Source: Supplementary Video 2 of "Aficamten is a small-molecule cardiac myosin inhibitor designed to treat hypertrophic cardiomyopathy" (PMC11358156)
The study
The authors study aficamten, a small molecule aimed at cardiac myosin and developed for hypertrophic cardiomyopathy. They test what it does to purified myosin, muscle fibres, heart muscle cells and animals.

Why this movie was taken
It is one of four in vitro motility movies (control with 2% DMSO, then 1, 10 and 100 µM aficamten); this is the 1 µM condition, as printed in the frames. There are no cells. A glass flow chamber is coated with bovine cardiac heavy meromyosin (HMM, two-headed myosin fragment). Actin filaments stabilised with phalloidin-Atto488 are added with 2 mM ATP, an ATP-regenerating mix, 0.3% methylcellulose and 2% DMSO. The bright lines are the labelled actin filaments; the myosin is not labelled. Single panel, greyscale, TIRF microscopy, 100× objective. One frame per second for 1 min (printed clock 0 to 60 s). Scale bar 10 µm.

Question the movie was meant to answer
How do actin filaments behave on a cardiac myosin surface with 1 µM aficamten present: do they stay on the surface, do they move, and how fast?

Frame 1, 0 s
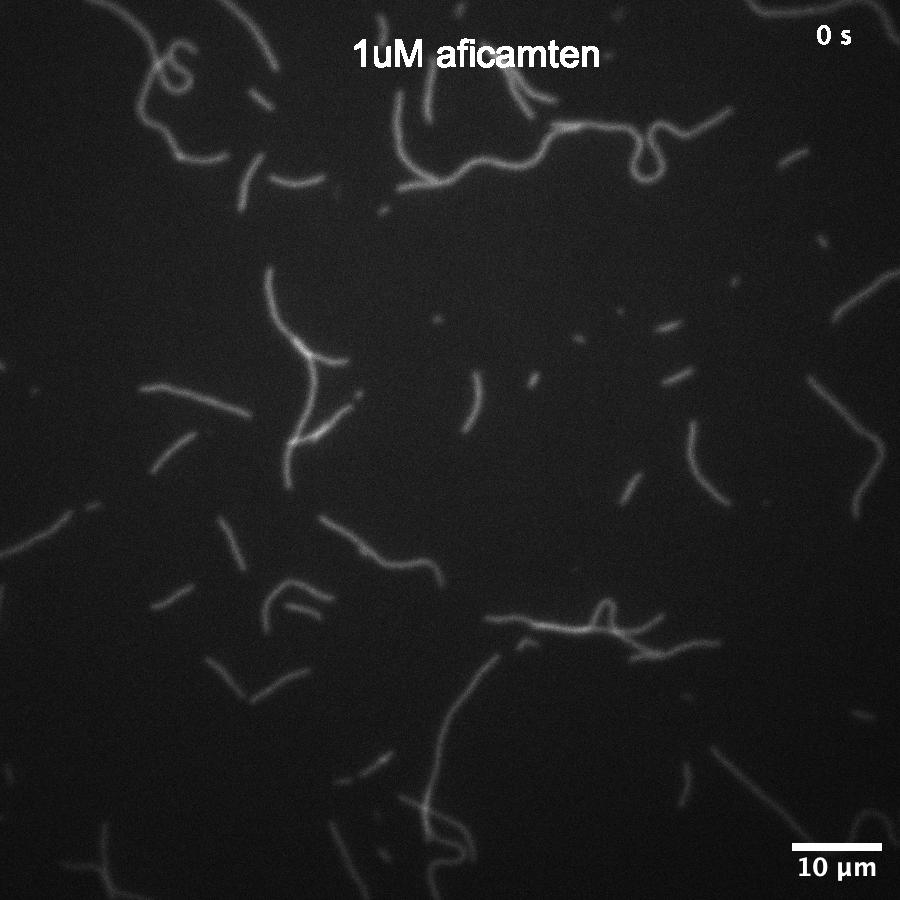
This is cardiac muscle's force generator stripped to two proteins: actin filaments lying on glass coated with unlabelled, two-headed HMM. Each head binds actin weakly while holding ADP and phosphate, releases phosphate as it swings through its power stroke, releases ADP, then binds fresh ATP and lets go. Because HMM is anchored, the stroke moves the filament instead, normally along its own axis with the pointed end leading. In other biochemical work, aficamten slows phosphate release and favours a weakly bound, pre-power-stroke state, so it should reduce the number of heads driving at any moment. The test is whether 1 µM leaves enough working heads to slide the filaments, and at what speed.

At 0 s the filaments lie in sharp focus within the thin TIRF layer, so they are held at the surface. Methylcellulose also confines them there, so this alone does not prove strong myosin binding. They range from about 1 µm fragments to strands of tens of micrometres. Some bend into loops only 3–4 µm across, tight for stiff phalloidin-actin, so probably heads pin or push them locally. Brighter stretches with forks are probably filaments overlapping, since nothing here makes branches. A single frame cannot show whether they are moving.

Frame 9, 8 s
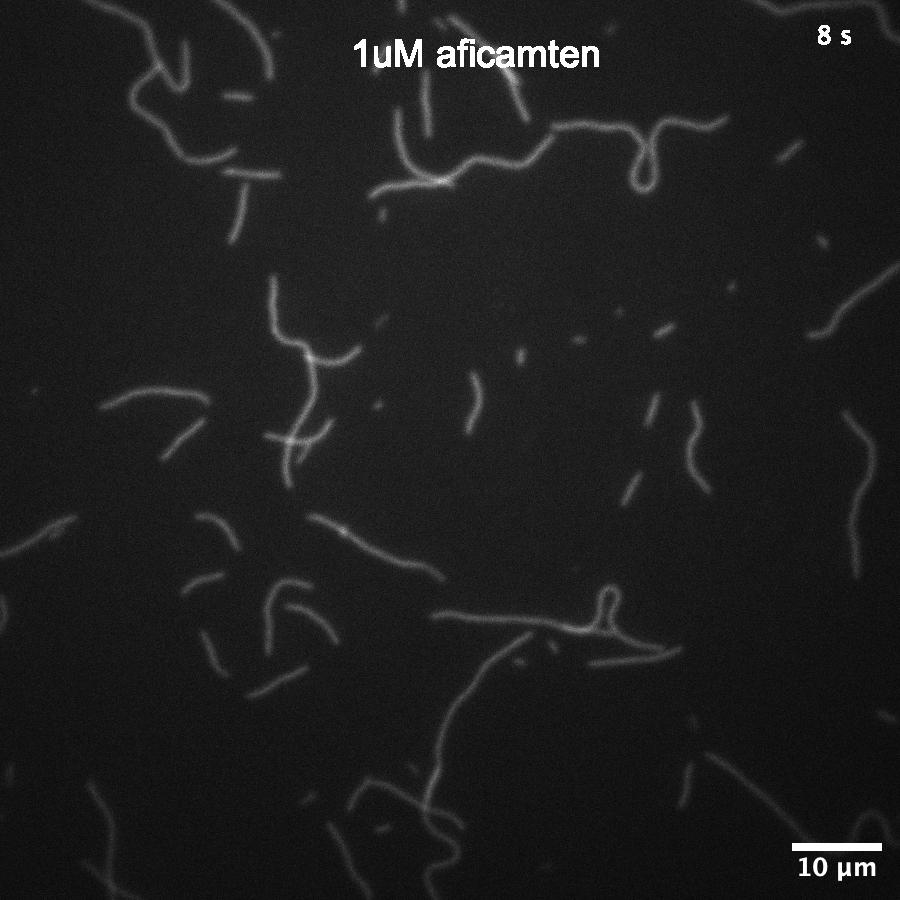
Working heads are clearly still driving: 1 µM aficamten leaves enough of them cycling to slide actin. Many filaments advance lengthwise, with the rear largely following the path laid by the front, which marks motor-driven motion rather than drift, since neighbours go in different directions. Most mobile filaments cover about 2–5 µm in 8 s, roughly 0.3–0.6 µm/s, with a few near 0.7. Whether this is slower than normal needs the DMSO control.

Motion is uneven. A few filaments, including a curved one near the centre, barely move, probably held by damaged or strongly bound heads; in other motility assays such ATP-insensitive heads are known obstacles to sliding (PMC6494787). Where one segment pushes against a held one, the filament should buckle, which probably explains the small hairpin that grows taller. The smallest fragments mostly swivel or jitter in place, as expected if few heads grip them at once.

Filaments slide past and across each other at several former forks, supporting the overlap reading. None of the clearly followed filaments leaves the surface.

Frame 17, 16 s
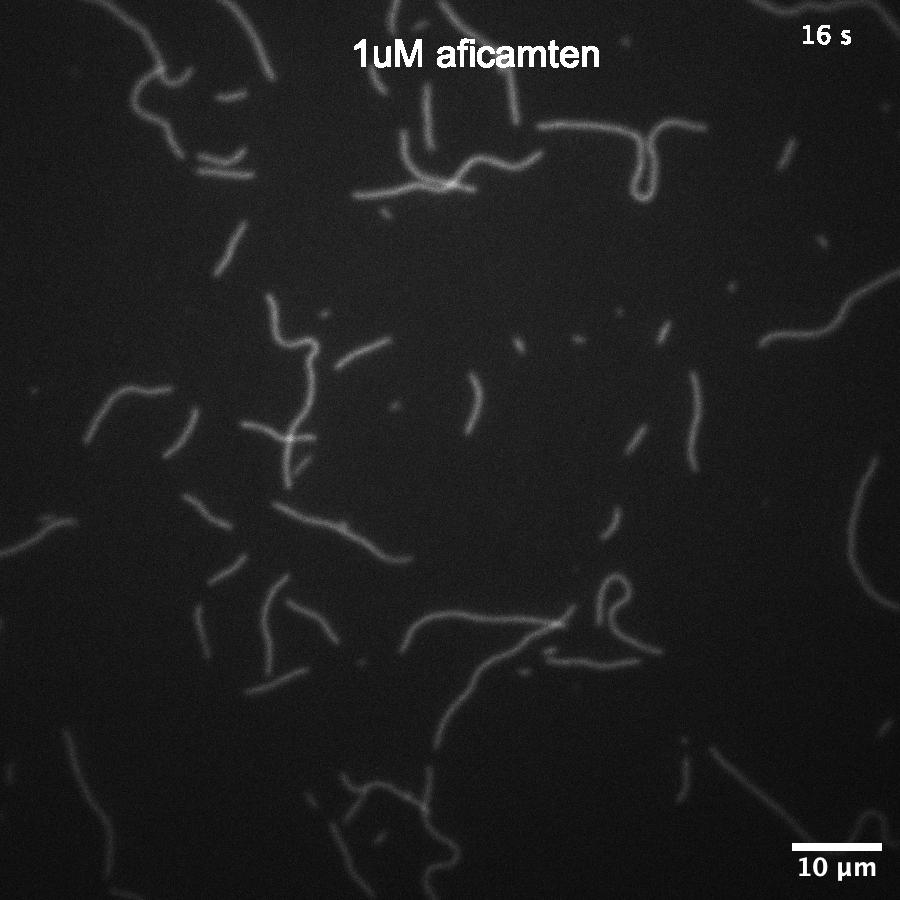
The HMM heads keep driving at an unchanged pace, so 1 µM aficamten is not progressively slowing the moving filaments. Most of these cover about 3–5 µm in 8 s (0.35–0.6 µm/s), the fastest over 6 µm, while the curved filament near the centre stays held along its whole length.

Both hairpins support the idea of pushing against resistance. In the upper one, the rear is drawn in about twice as far as the front advances, and the excess goes into a longer, tighter loop. In the lower one, one end stays put while the other feeds into a widening loop; its long neighbour slides clear, showing they were two overlapping filaments.

The same forces probably break actin: at about 9 s, a piece 5–6 µm long separates from a long, winding filament with no brighter overlap beforehand. The gap that opens at about 14 s in the long strand lower down is different. There a bright, doubled stretch shortens steadily until the ends part, so two overlapping filaments of similar direction slide off each other. No clearly followed filament leaves the surface.

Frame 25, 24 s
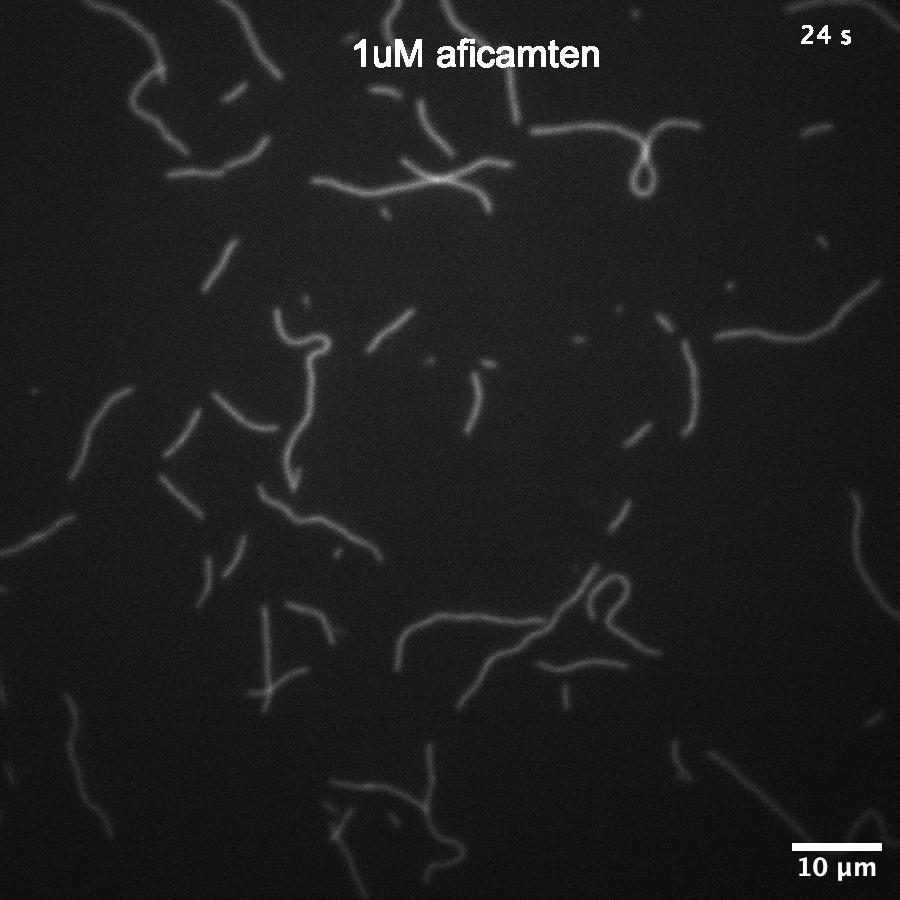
The HMM heads keep sliding actin at much the same pace: moving filaments advance about 2.5–5.5 µm in 8 s (0.3–0.7 µm/s). Direction is set by each filament's polarity, since the randomly anchored heads can swivel. Two short parallel neighbours at upper left slide opposite ways until their ends meet and look like one strand, which is contact, not evidence of joining. Another filament crosses and clears the long bent one left of centre.

Local resistance still dominates some filaments. The bent one's upper end is drawn in while its kink sharpens. The upper hairpin stops growing and pinches into a teardrop, with its ends advancing only about 1 µm, so drive and drag probably now nearly balance. The curved filament near the centre stays held.

Across the lower gap, the front filament moves about 5 µm while the one behind follows by only about 2.5 µm. Having first overlapped, these two share a direction but are driven, or held back, independently. No clearly followed filament detaches.

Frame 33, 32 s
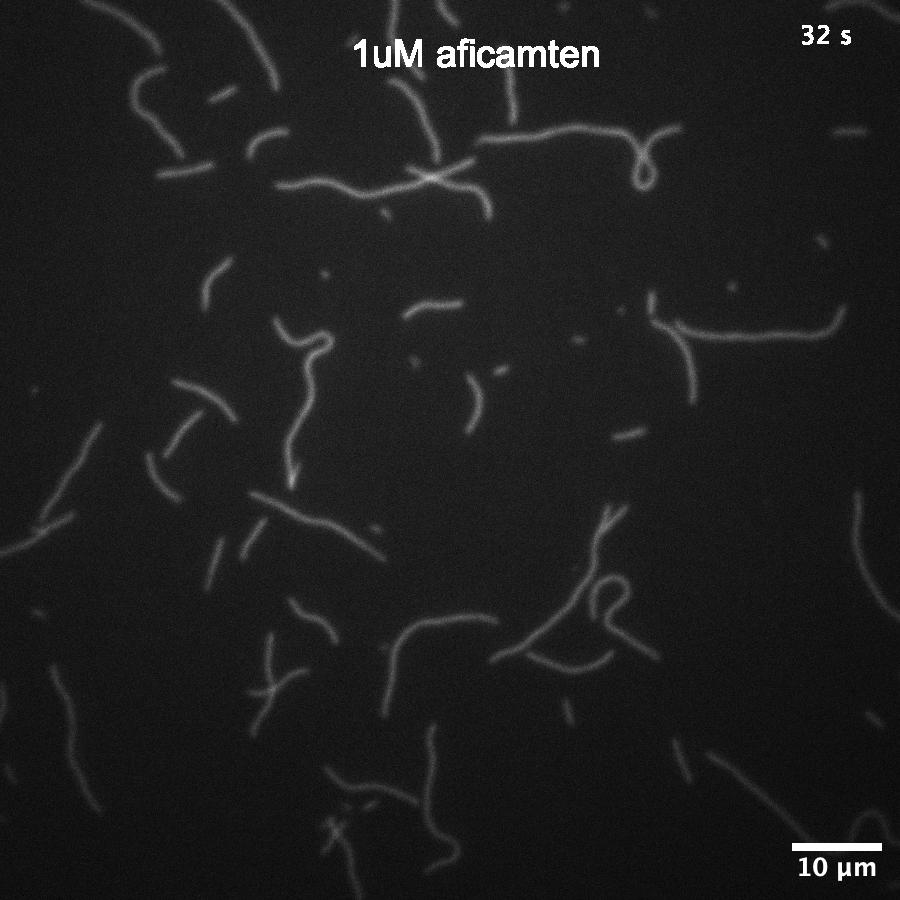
The HMM heads still slide actin at about 0.3–0.7 µm/s halfway through the record, so the drug shows no cumulative slowing of the moving filaments.

What changes is resistance. The upper hairpin, which I read as nearly balanced, lets go: its left end now advances about 6 µm while the other end is drawn in only about 2 µm. The extra length comes out of the loop, which shrinks. Probably an obstructing head released, letting motors near the front pull out the stored slack. The lower loop has stopped changing, and the curved filament near the centre stays held.

Contact does not bind filaments together. The two upper-left neighbours that met end to end part again in opposite directions, and the lower fork separates as its filaments slide opposite ways. In the upper crossing, one filament slides about 4 µm over a nearly stationary partner. Stalling is therefore local, probably set by damaged or rigor-like heads, which the images cannot identify. No clearly followed filament detaches.

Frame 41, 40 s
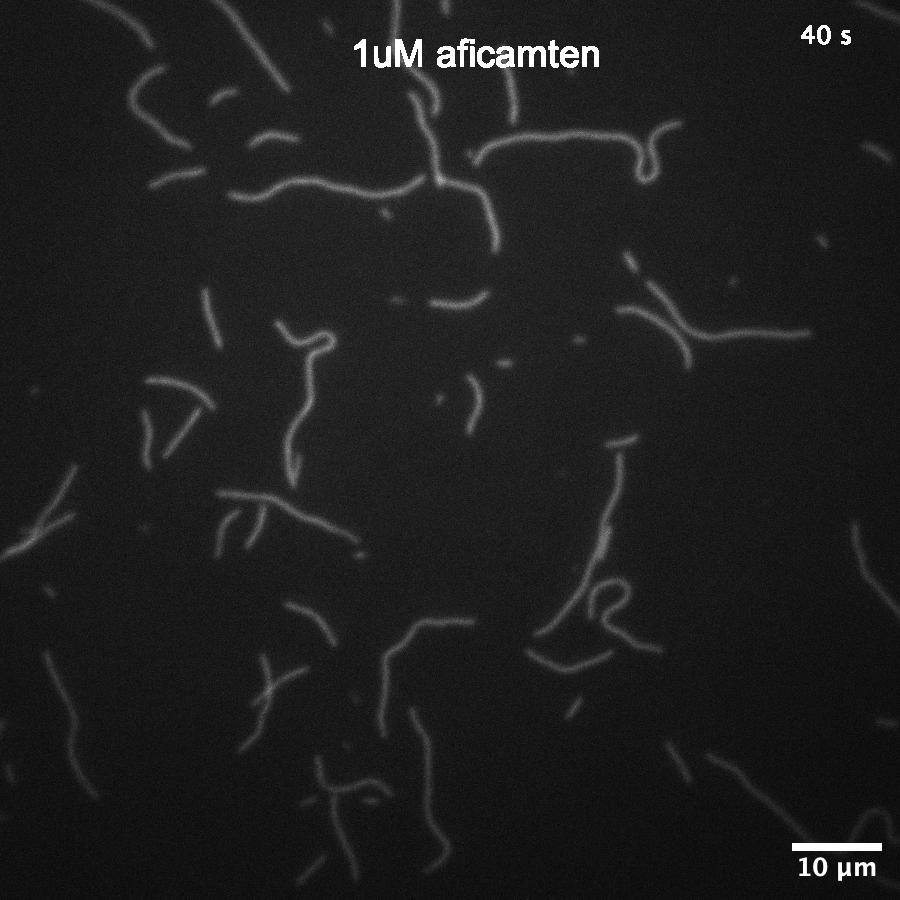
The HMM heads keep sliding actin at the same pace: moving filaments mostly cover about 2.5–5 µm in 8 s (0.3–0.6 µm/s), the fastest over 6 µm, so 40 s with 1 µM aficamten brings no visible slowing of those that move.

Local restraint comes and goes. In the upper crossing, the long filament slides clear while the shorter, bent strand beneath it moves about 4 µm the opposite way. The upper hairpin's crossed loop opens into a U: its right end stays put while its front, now turning downward, advances only about 2.5 µm, presumably using stored slack. The bent filament left of centre has now stopped almost completely, and the lower loop and curved central filament remain held. Probably, restraining heads let go of some filaments but not others.

One fragment of about 1 µm shifts roughly 8 µm in uneven hops. Small mobile fragments in this field wander like diffusing particles rather than running steadily, so this is probably mostly Brownian motion in the methylcellulose layer, with heads too few to hold or steer it. No clearly followed filament detaches.

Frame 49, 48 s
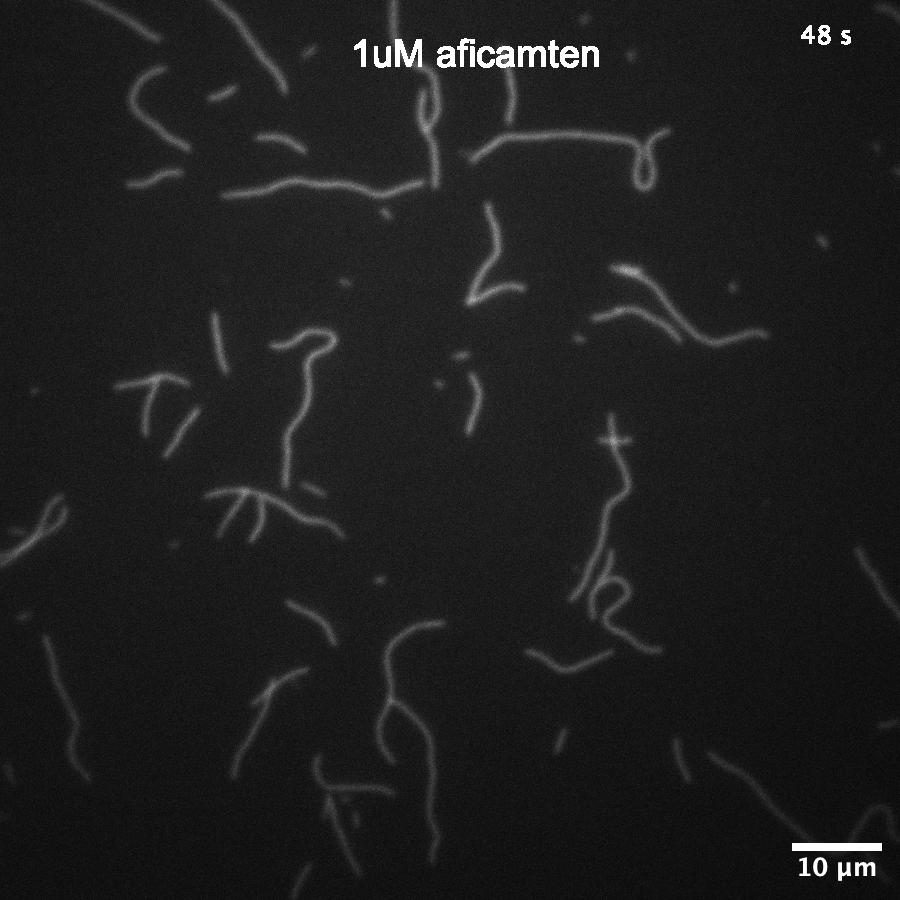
The HMM heads are still driving at 48 s with no slowing of the filaments that move: they mostly cover about 2.5–5 µm in 8 s (0.3–0.6 µm/s), the fastest about 6 µm. The bent strand from the upper crossing, freed earlier, runs about 6 µm and meets a neighbour tip to side, forming a V by contact alone.

Restraint keeps shifting. The upper hairpin's front stalls again while its right end is drawn in about 1.5 µm, so its U re-crosses into a loop; release was temporary. Below and right of centre, a long filament's rear advances about 5.5 µm but its front, crossing a nearly stationary short filament, only about 4 µm, and a kink takes up the difference, as expected if rear motors outpush a resisted front.

A faint 2–3 µm piece pivots away from the bent filament's lower end at about 46 s. It was a separate short filament there from early on and had lain alongside since about 22 s, so the apparent hook was two filaments, and nothing broke. The wandering tiny fragment drifts back the way it came, vanishes at about 45 s, and one like it reappears nearby at 48 s, possibly a brief lift from the TIRF layer. No clearly followed long filament detaches.

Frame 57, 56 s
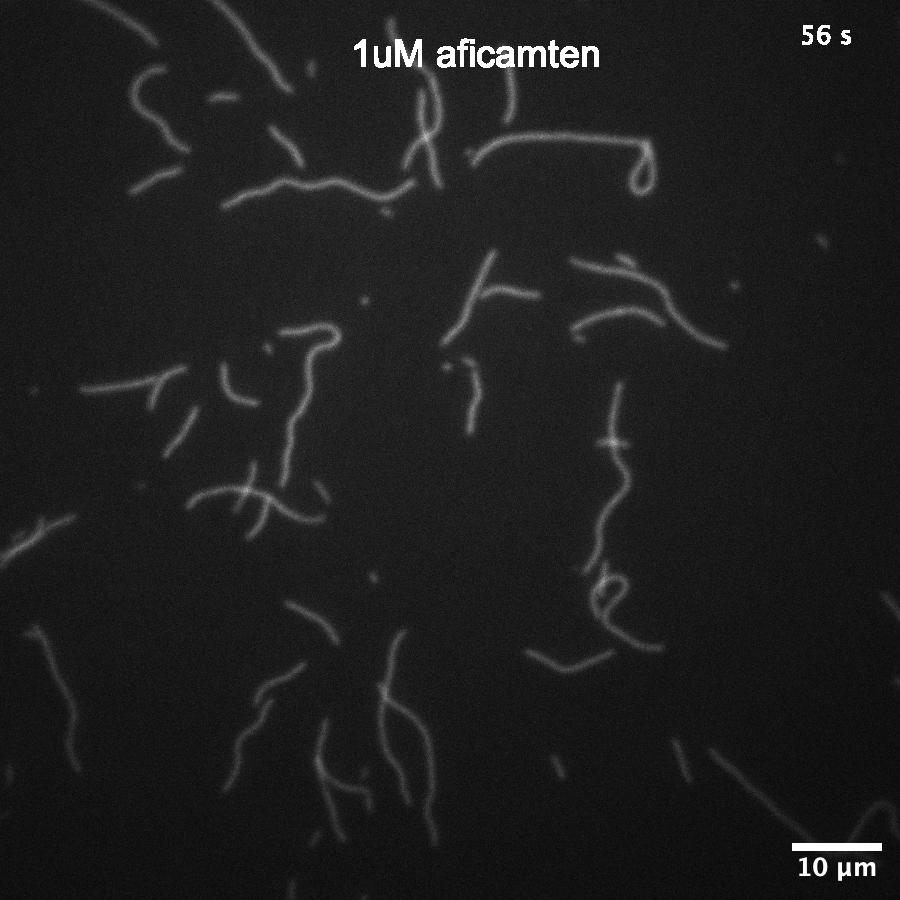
The HMM heads still slide actin near the end of the record: moving filaments cover about 2.5–5.5 µm in 8 s (0.35–0.7 µm/s), so 1 µM aficamten causes no visible slowing of the movers over nearly a minute, though fewer filaments now move. Whether it lowers speed still needs the DMSO control.

The V left by tip-to-side contact becomes a crossing as its longer strand runs about 5 µm past the junction while its neighbour creeps the other way, confirming two filaments. Right of centre, a filament slides out from its bright end and leaves a short fragment behind, so that brightness was overlap.

Free tips choose the path: left of centre, a filament's front swings through a sharp turn and the rest follows, probably because its flexing tip meets new heads to one side.

Restraint persists elsewhere. The upper hairpin's front stays stalled while its right end is drawn in another 2 µm, to the neck of the loop. The previously kinking filament now advances evenly at both ends, about 3.5 µm, so its slack has stopped growing. No clearly followed long filament detaches.

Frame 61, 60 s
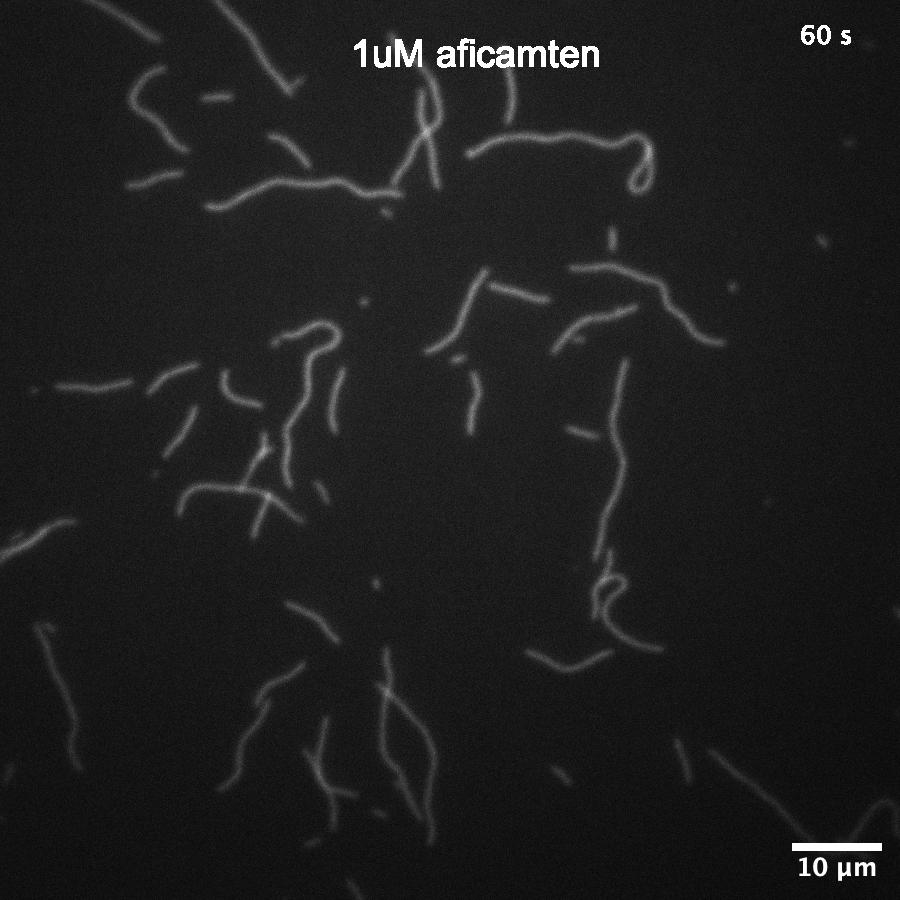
The HMM heads are still driving actin at the end of the record: moving filaments cover about 1.5–3 µm in 4 s (0.4–0.7 µm/s), so a minute in 1 µM aficamten does not slow those that still run.

Below the bent filament left of centre, a filament about 6 µm long keeps sliding, at roughly 0.4–0.5 µm/s, across a longer one and toward the bent filament's side. At 57 s a small fragment appears just ahead of its tip, looks 2 µm long at 58 s, and by 59 s the two touch and look like one longer strand. At 60 s they overlap as a bright knot. This is contact rather than growth or joining; the fragment probably drifted in or settled from solution.

Restraint eases elsewhere. As the long filament right of centre and the short one it crossed slide apart, the long one's front advances about 3 µm, its rear a little under 2 µm, and its kink straightens, probably pulling out stored slack. The upper hairpin's front moves at most 1 µm while its long arm turns wavy, consistent with compression. The curved central filament remains held.

No clearly followed long filament detaches. Any speed reduction still needs the DMSO comparison.

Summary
Anchored cardiac HMM heads use ATP to pull actin filaments lengthwise: each head binds, strokes and releases, and filament polarity sets the direction. With 1 µM aficamten, sliding was under way by 8 s. Moving filaments mostly ran at 0.3–0.7 µm/s, with a median near 0.5, and those that kept moving did not slow. One strand of about 20 µm right of centre ran at about 0.7 µm/s until 40 s. Its front slowed to 0.4–0.5 µm/s while crossing a short filament, then regained about 0.7 µm/s as they parted.

Local restraint opposed the motors. The upper hairpin tightened by 16 s, paid out slack by 32 s, then stalled again. The curved central filament stayed held throughout. One filament probably broke at about 9 s; other apparent breaks and branches proved to be overlaps. No clearly followed long filament left the surface.

Fewer filaments moved later. About 40% of filament ends were advancing over the first half minute, about 30% in the second, and 20% over the last 8 s. Those that stopped include the shallow V below the lower loop (at about 28–30 s) and a short upper-left strand (at about 48 s).

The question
Partly answered. With 1 µM aficamten, actin stays on the cardiac HMM surface and many filaments slide directionally, so this dose does not abolish motility. This movie alone cannot show a drug effect. In the companion DMSO movie, measured the same way, movers ran faster (median 0.58 against 0.49 µm/s here; fastest tenth above 0.95 against 0.70), while no larger share of ends was moving (about 30% against 35%). At 10 µM only about 8% of ends moved and at 100 µM about 3%, yet filaments stayed on the surface. That fits modest slowing at 1 µM and near-arrest above it, but with one field per dose it is suggestive only. Retention is weaker evidence for myosin binding, because methylcellulose also confines actin.

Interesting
1. Stationary filaments accumulate here while others keep moving; the single DMSO field has many held filaments too, but no such decline. Damaged, rigor-like heads, perhaps from light exposure, could explain local holding better than general ATP loss. I am fairly sure of the trend, unsure of the cause. Repeat in many fields per dose, vary illumination, and remove inactive heads, which raises the motile fraction in other HMM assays (PMC6494787).

2. The upper hairpin stores and releases slack (16, 32, 48 and 60 s), as if motors push against obstacles that sometimes let go. The length changes are clear; obstacle release is a guess. Label HMM sparsely, add known rigor-like heads, and test whether aficamten changes the frequency of buckling.

3. Small fragments behave unlike long filaments: some stay in one place for the minute, while others wander like diffusing particles, and one drifted about 8 µm between 32 and 40 s and then turned back. Few heads meet a short filament, so whether it is held, steered or free may be especially sensitive to a drug that reduces working heads. I am fairly sure of the wandering; fragment identity is sometimes uncertain between frames. Image faster, and measure directedness against length, HMM density and dose.

